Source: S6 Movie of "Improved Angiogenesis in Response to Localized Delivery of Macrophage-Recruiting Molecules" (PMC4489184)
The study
The authors implant small polyethylene glycol diacrylate (PEGDA) hydrogel discs that release growth factors into a pocket cut in the mouse cornea, which normally has no vessels. They use fluorescent reporter mice and microscopy to study the vessels and other cells that appear in response to different factors.

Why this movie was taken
It is the later of two stages at which macrophages and vessels were filmed together; the other stage was day 4 after implantation. This is a live, anaesthetised Csf1r-EGFP; Flk1-myr::mCherry mouse, 11 days after implantation of a hydrogel releasing PDGFBB and FGF2, filmed by confocal microscopy at the surface of the hydrogel. Green is Csf1r-EGFP, which marks macrophages (phagocytes). Magenta is Flk1-myr::mCherry, which labels endothelial cell membranes and so shows the blood vessels. Single panel, one image every 60 s for 2 h 10 min; the printed clock is h:mm:ss. Scale bar 20 µm.

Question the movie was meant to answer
At this stage, where are the macrophages relative to the vessels, what shapes do they have, and how much do the macrophages and the vessels move or change over about two hours?

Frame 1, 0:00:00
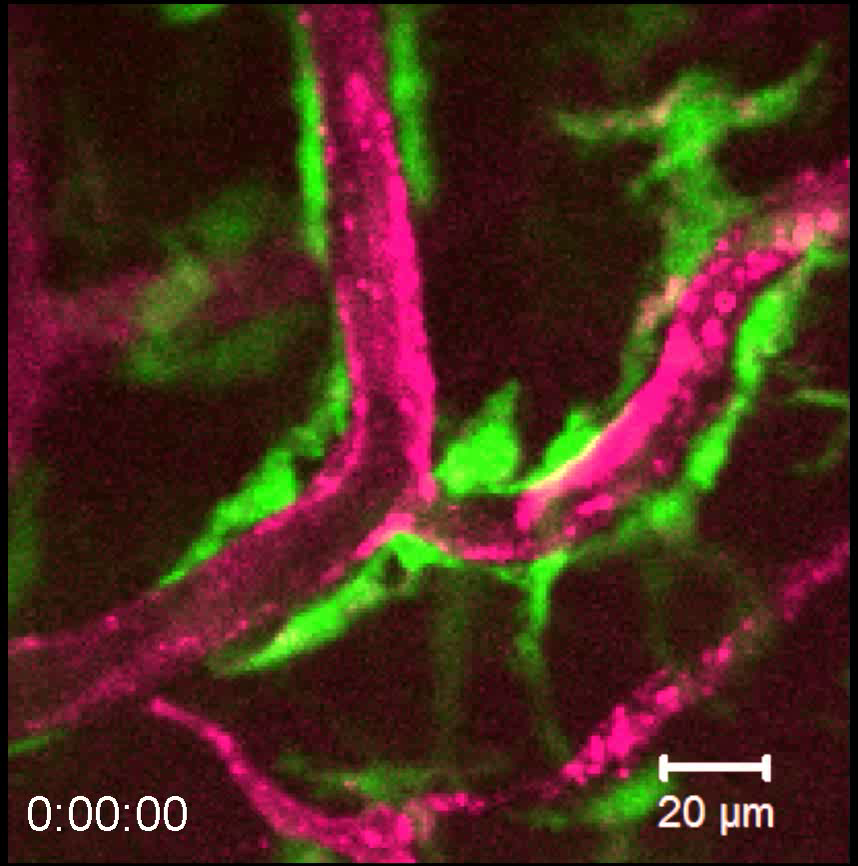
The normally vessel-free cornea has been vascularised by endothelial cells responding to the implant's growth factors: FGF2 is known to drive endothelial growth, while PDGF-BB mainly recruits the mural cells that stabilise vessels. Macrophages can support such growth by releasing angiogenic factors, bridging sprouts and clearing debris, and in many mature tissues they settle as perivascular residents. The movie probes which behaviour prevails at day 11, when vessels could still be sprouting or already be stable.

The endothelium has already built a branched tube network. Flk1-mCherry outlines walls around a darker lumen about 15–18 µm wide, joined at a junction by a narrower branch. Below, a thin, beaded endothelial strand shows no clear lumen; it could be an immature, regressing or simply out-of-plane capillary. Bright puncta within the walls are probably membrane vesicles in endothelial cells.

Most Csf1r-EGFP macrophages lie against the outer vessel wall, stretched along its axis, with plumper cells in the crook of the junction. One extends a long process from the branch toward the thin strand, and a stellate cell reaches into the matrix with several arms. These shapes suggest adherent, perhaps surveying cells, but one frame cannot show whether they crawl. Mural cells are unlabelled, so vessel maturity remains an inference.

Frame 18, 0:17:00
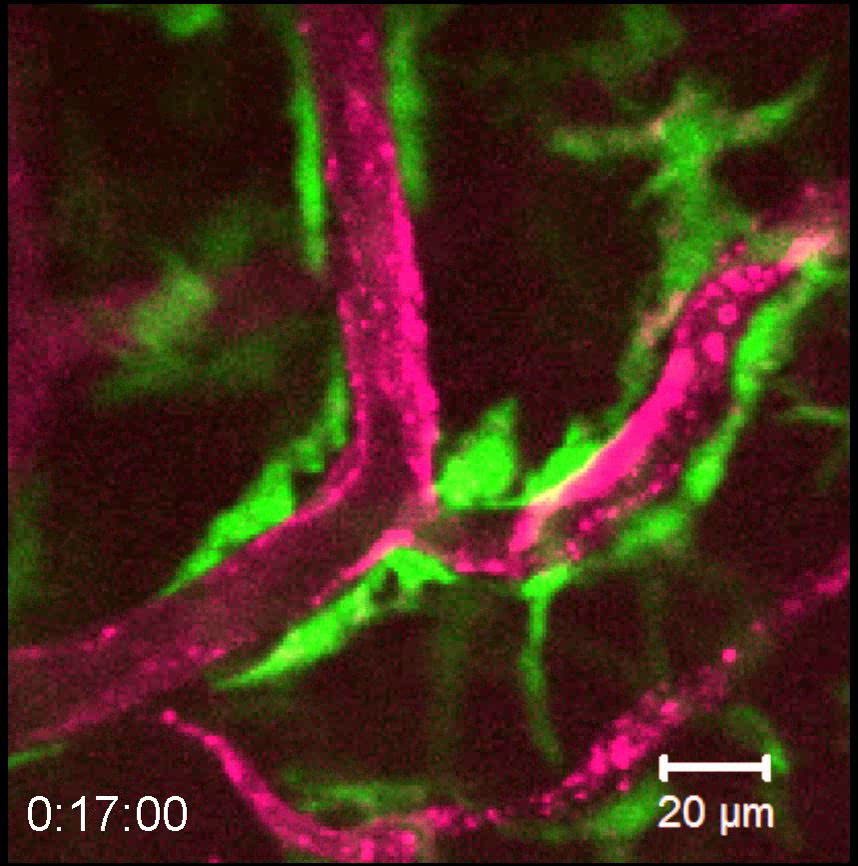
The perivascular macrophages behave as anchored cells over these 17 minutes: allowing for a small drift of the whole field, each elongated cell keeps its stretch of vessel wall, and the plump pair stays in the crook of the junction. Crawling macrophages commonly move a micrometre or more per minute, so migrating cells should have shifted visibly. This supports adherent residence, probably through integrin attachment to the vessel's basement membrane.

Activity is confined to their arms. The long process reaches the thin strand until about 0:13, then its tip pulls back roughly 6 µm. Its neighbour farther along the branch wall has a fainter process that meets the strand about 10–15 µm farther along and appears to pass it: a curved Csf1r-EGFP arm lies on the far side from about 0:04, is some 30 µm long by 0:08, and carries a bright swelling by 0:16, perhaps cytoplasm or organelles moving along it. By 0:17 the two parts look continuous, although one optical plane cannot show whether the arm goes over, under or around the strand.

The endothelium keeps its calibre and branching, with no new sprout. In the lower branch wall, an elongated Flk1-mCherry patch gives way to separate puncta by about 8 minutes, perhaps through membrane trafficking, although focus remains an alternative.

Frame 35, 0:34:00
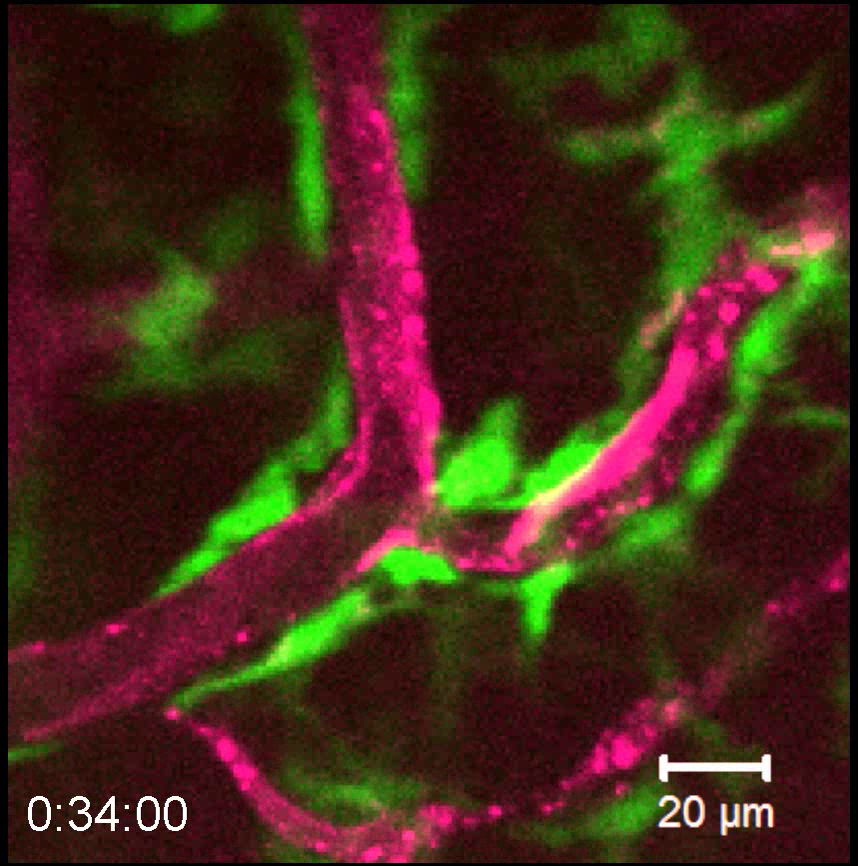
The macrophages are remodelling their arms while their bodies stay anchored. The cell beneath the narrower branch steadily withdraws its long process from the direction of the thin endothelial strand: its bright part shortens from about 35 µm to a stump of 12–15 µm with a faint tapered tip, roughly a micrometre per minute. This progressive shortening beside stable neighbours makes real retraction more likely than focus loss. Actin disassembly and myosin contraction probably pull cytoplasm back toward the adherent body.

Its neighbour keeps its own process across the strand. On the far side, that arm's tip broadens and branches around 0:20–0:23, a bright swelling sits closer to the strand at 0:26–0:31 than it did at 0:17, and the far end then fades and draws in by 0:34. The swelling's inward shift suggests cytoplasm or cargo returning toward the body.

The macrophage under the main vessel extends instead. Its tapered tip advances about 8 µm, mostly between 23 and 26 minutes, and then stays next to the bead at the strand's end. Contact cannot be confirmed in one optical plane, but simultaneous extension and retraction fits local surveying better than migration.

The endothelium keeps its calibre, junction and strand path as these arms move, so nothing yet links the probing to sprouting or fusion.

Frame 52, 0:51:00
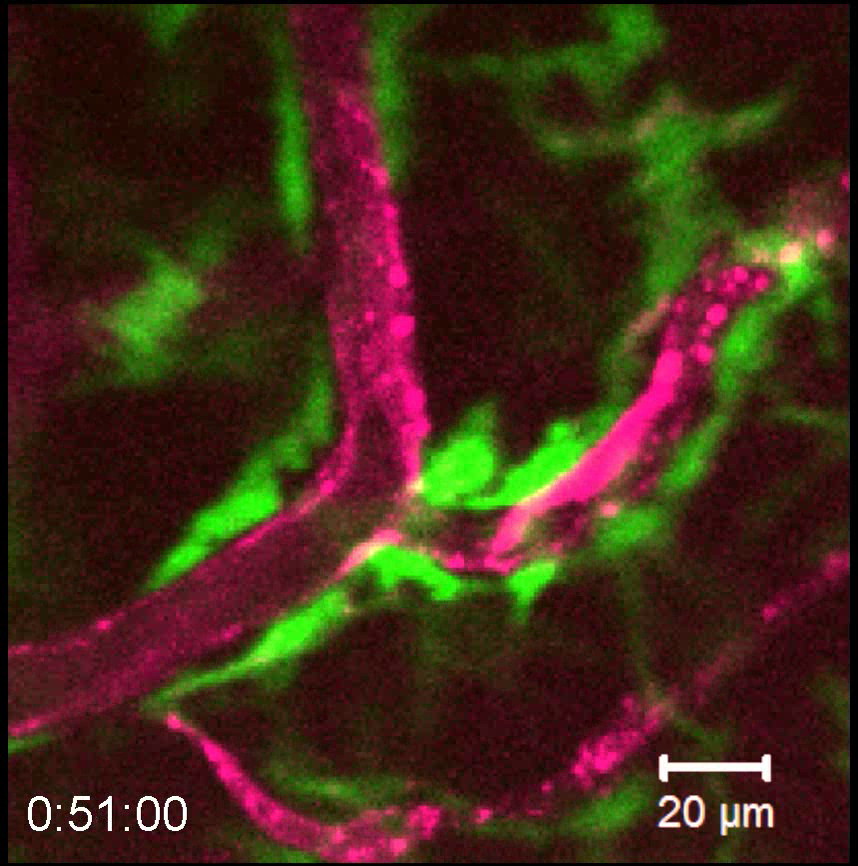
The macrophages keep exchanging arms while their bodies stay anchored. The cell beneath the narrower branch completes its first withdrawal: the stump halves from about 12 to 6 µm by 0:50, and the fine tapered tip that lingered until about 0:44 fades away. By 0:51 a new blunt tip pushes out from the same place, so withdrawal turns to protrusion within a minute or two.

The neighbour's process still runs from the branch wall to the strand and past it. It sharpens from about 0:37, and its part beyond the strand bends into a hook by 0:45, so this arm is also being reshaped. The neighbouring plump cell raises a short, blunt bulge on its matrix-facing side by 0:48, probably through local actin assembly.

The macrophage under the junction switches between a compact wedge and an elongated form every few minutes. The vessel wall and cells beside it stay sharp and unchanged, so fast edge protrusion and withdrawal is more likely than a focus shift.

The tapered macrophage stays beside the strand's end, which lies 2–3 µm farther from the main vessel by 0:51; strain, focus or a slight retraction could each explain this. The junction and vessel calibre hold, with no new sprout.

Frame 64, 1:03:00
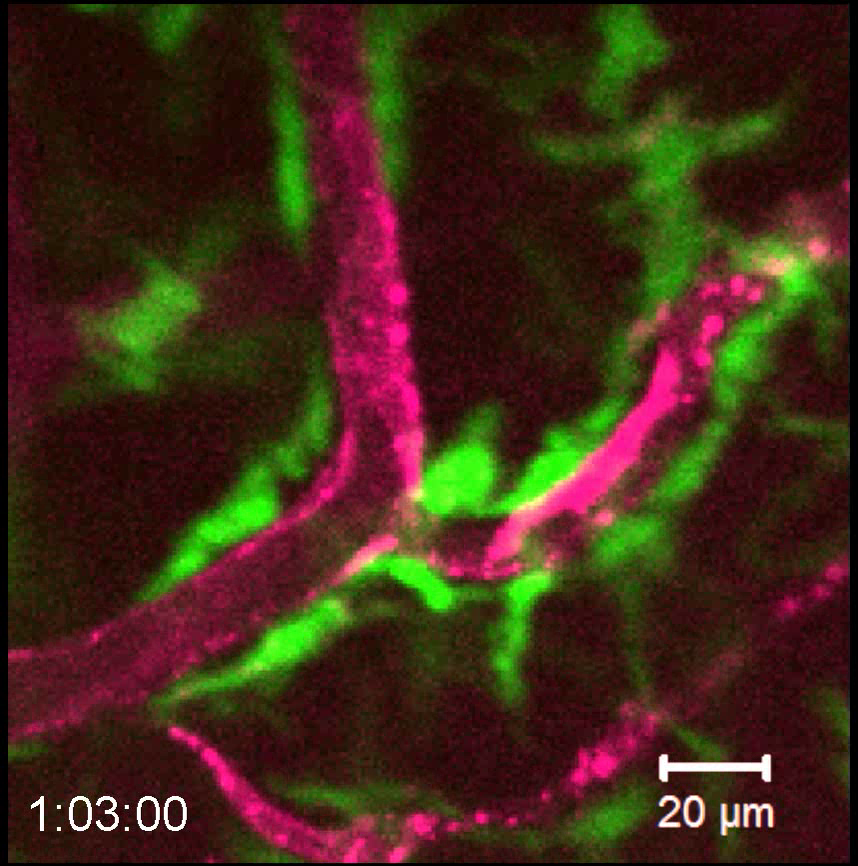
The macrophage beneath the narrower branch reverses its earlier retraction: from the remaining stump it sends an arm back into the matrix, in the general direction of the thin endothelial strand. The arm grows from about 10 to 24 µm in 12 minutes, at first by one to two micrometres per minute and then more slowly after about 0:57, when its shaft raises a small side ruffle. Its base stays at the vessel wall, so this is protrusion from an anchored cell, probably driven by renewed actin assembly with new, temporary adhesions to the matrix. The tip still falls well short of the strand, so contact is not restored. Withdrawal and regrowth at one site favour repeated local sampling over a cell leaving the vessel.

The neighbour's fine process still crosses the strand, with an arm on its far side. The junction macrophage still alternates between wedge and elongated forms while the structures beside it do not, which fits rapid edge movement.

The strand's bright end moves about another micrometre away, opening a gap to the tapered macrophage's tip. The endothelium otherwise holds its junction, calibre and strand path, so this arm regrows without visible vessel remodelling.

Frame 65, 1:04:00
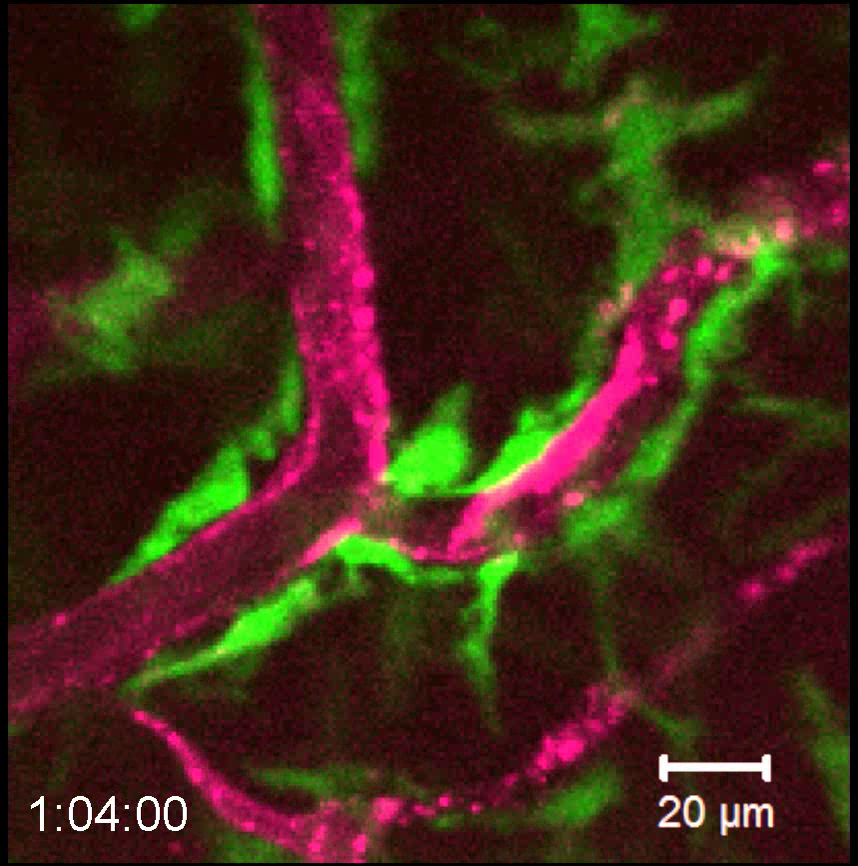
The tissue changes little in this minute. Vessels, macrophages and the thin endothelial strand all move together by about 7 µm, keeping their spacing, so this is movement of the eye or stage and not cell crawling. Every perivascular macrophage keeps its place on the endothelium, which retains its junction and calibre.

The junction macrophage was already drawn out along the branch wall and stays so, now with a thinner link reaching the base of its neighbour's arm. The cells and walls beside it are no sharper than before, so the jump gives no reason to blame focus for its changing outline.

The regrown arm remains rooted at the wall and now shows a faint, tapered tip about 8 µm beyond its bright part. This is fast for one minute of growth, so the thin tip may have tilted or slid into the plane as the tissue moved; renewed protrusion is also possible. It still falls short of the strand.

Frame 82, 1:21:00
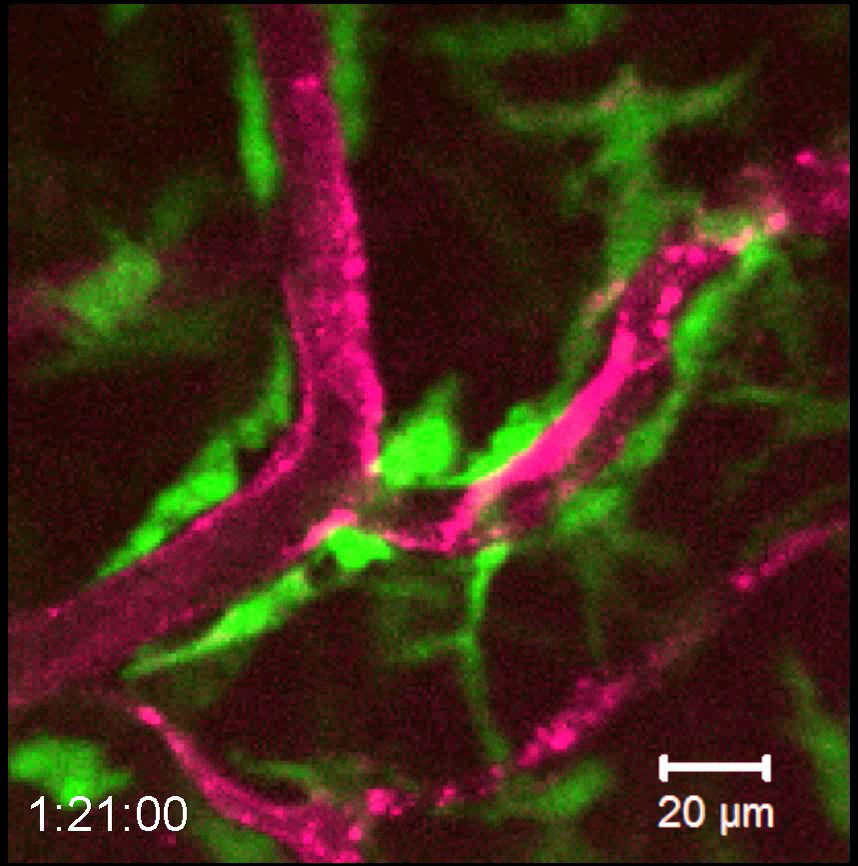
The macrophage beneath the narrower branch now carries its regrown arm back to the thin endothelial strand while its base stays on the vessel wall. A side branch about 15 µm long appears within one minute, by 1:05, probably partly by swinging into the plane, and shrinks by about 1:12. The main tip meanwhile advances roughly 10 µm, mainly between 1:10 and 1:12, and holds near a gap in the strand's beads, giving a total length of about 40 µm. This burst and pause suggests actin-driven protrusion followed by adhesion, though one optical plane cannot prove contact.

The neighbour does the reverse. Its arm beyond the strand shortens to about 10 µm by 1:14 and is gone by 1:17, and the remaining process then falls short of the strand by 1:21. Loss from the tip inward favours withdrawal over focus loss.

A different behaviour appears near the strand's other end: a rounded Csf1r-EGFP cell enters from the edge at about 1:18 and advances roughly 4 µm per minute. It is probably a crawling macrophage, although rising into the plane could contribute.

The junction macrophage still changes outline reversibly. The vessels keep their junction and calibre, with no sprout. The strand's bright end has receded further, and a faint Flk1-mCherry thread shows between it and the main vessel, so they may be connected just out of focus.

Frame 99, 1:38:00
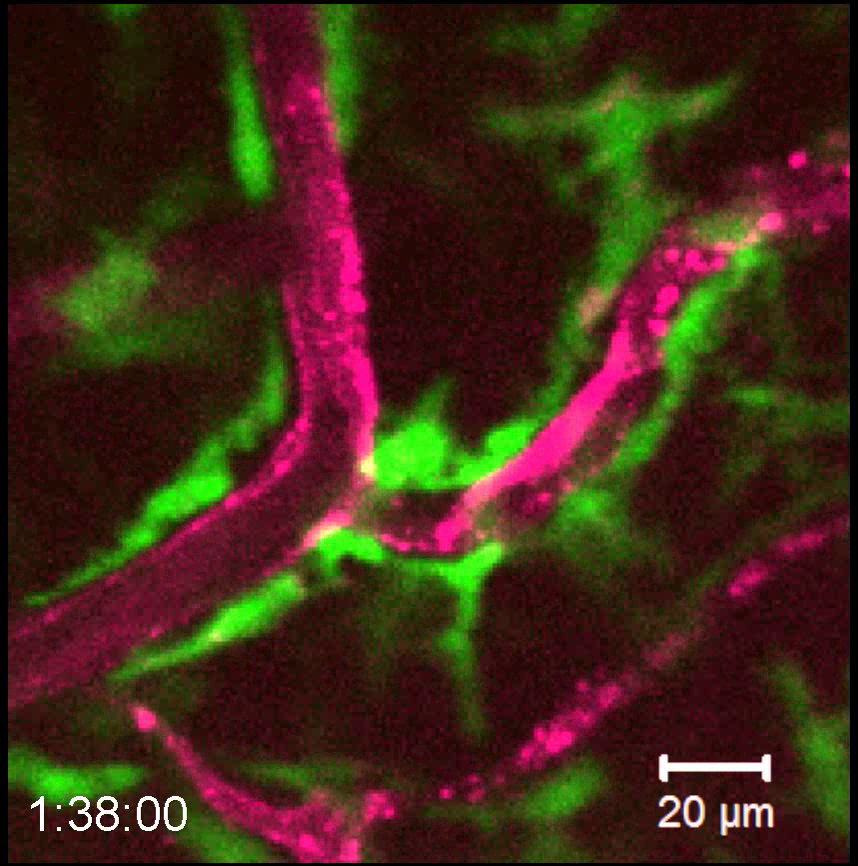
The macrophage beneath the narrower branch probes sideways and then withdraws again from the thin endothelial strand. Its side branch is a stub at about 1:25, extends to roughly 25 µm by 1:29, and collapses to a stub by about 1:33. The main arm stays near the strand until about 1:32, then its tip fades and pulls back roughly 5 µm or more by 1:38. The base stays rooted and broadens along the vessel wall. The cell may be detaching its outer adhesions and drawing cytoplasm back to the body, although focus could explain some of the dimming.

The rounded cell that entered near the strand's other end does not keep crawling: a lobe reaches about 28 µm into view by 1:23, draws back to about 15 µm by 1:27 and returns to about 25 µm by 1:31. It probes with little lasting advance, so sustained migration is unsupported.

From about 1:30 another fine Csf1r-EGFP process lengthens along the strand's far stretch, by growth or entry into focus. Along the outer bend of the main vessel, an anchored macrophage shows a thin tail reaching about 10 µm farther along the wall. The vessels keep their junction and calibre. The strand's bright end stops receding about 7 µm from where it lay an hour earlier, a shift that could be retraction, tissue strain or focus.

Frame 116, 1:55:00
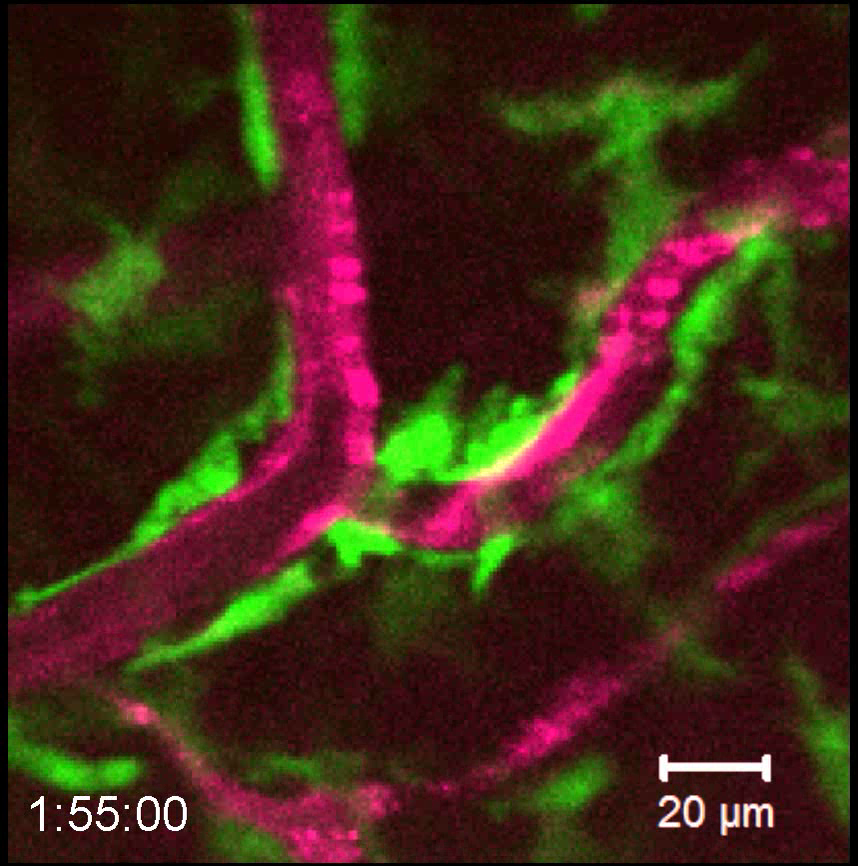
The macrophage beneath the narrower branch completes its second withdrawal from the thin endothelial strand: its arm shortens from about 35 to 11 µm, quickly until about 1:41 and then more slowly, becoming a stub by 1:52. The base stays at the vessel wall, and the link to the junction macrophage thins to a thread. Neighbouring cells stay sharp, so this is retraction more than focus loss, probably by release of distal adhesions and actomyosin contraction.

As this arm leaves, the neighbour farther along the wall approaches the strand again, at a new place about 14 µm from its earlier crossing. A broad, dim extension spreads toward it from about 1:40, reaches it by about 1:48, and by 1:51 to 1:55 shows a tip several micrometres beyond. Two neighbouring cells repeatedly reaching one strand strengthens the case for local surveying, though contact remains unproven.

On the opposite side of the same branch, the neighbour of the plump crook cell becomes more active. From about 1:44 it raises small knobs and short fingers into the matrix, and its body spreads roughly 10 µm farther along the wall. This is probably actin-driven ruffling and spreading, not departure from the vessel.

The endothelium keeps its junction, calibre and general strand path, so macrophage edges still remodel far faster than the vessels.

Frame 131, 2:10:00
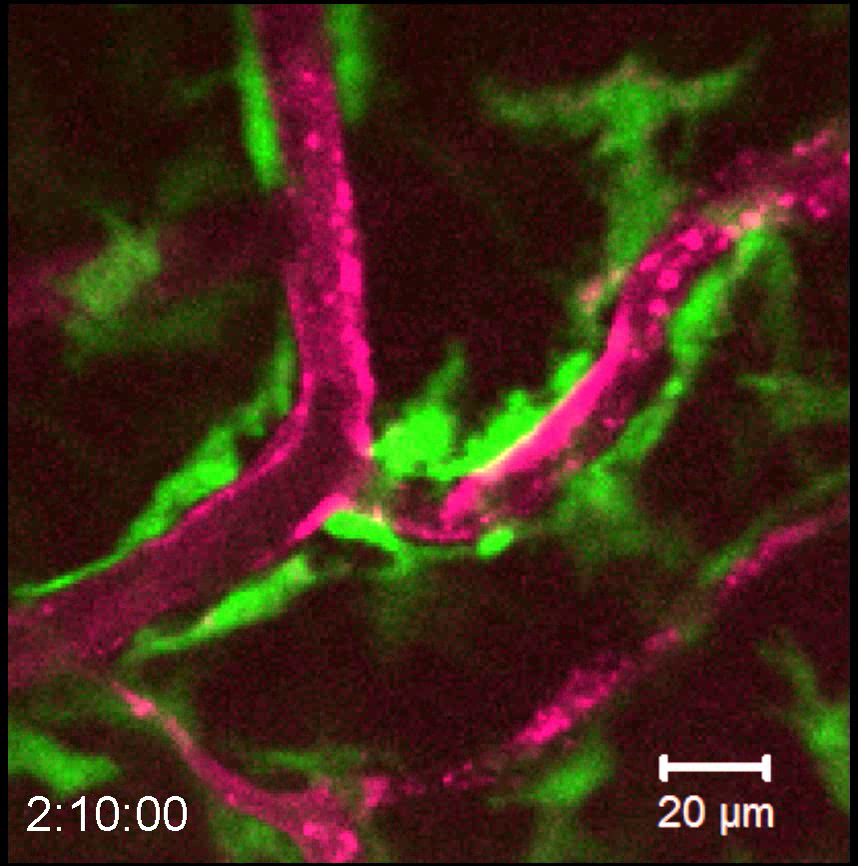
The perivascular macrophages end the movie still anchored and still exchanging arms. The cell beneath the narrower branch finishes its second retraction: its roughly 10 µm finger shortens to a rounded knob against the vessel wall by about 2:02 and does not regrow. Its neighbour takes over: its process to the thin strand narrows into a distinct arm about 30 µm long at 2:04 to 2:08, then falls well short of the strand by 2:09, by rapid withdrawal or by leaving the plane.

The plump crook cell pushes a thin arm into the matrix, from about 10 to nearly 20 µm by 2:02, then draws it back to about 12 µm. From 2:02 it also puts a short wedge across the branch wall toward the lumen, which shrinks by 2:10; dermal perivascular macrophages can send protrusions into vessels (PMC4961461), but here it may simply lie over the wall. The cell beside it settles into blunt lobes. Probing therefore passes between cells, probably through local actin assembly and contraction.

The cell that entered near the strand's other end draws its leading edge back slightly. The strand's bright end moves partly back toward the main vessel.

Across 2 h 10 min, the endothelium shows no sprouting, confirmed fusion or lasting calibre change. At day 11, this fits resident, vessel-hugging macrophages with mobile edges on a settled network, although their function and any mural coverage remain untested here.

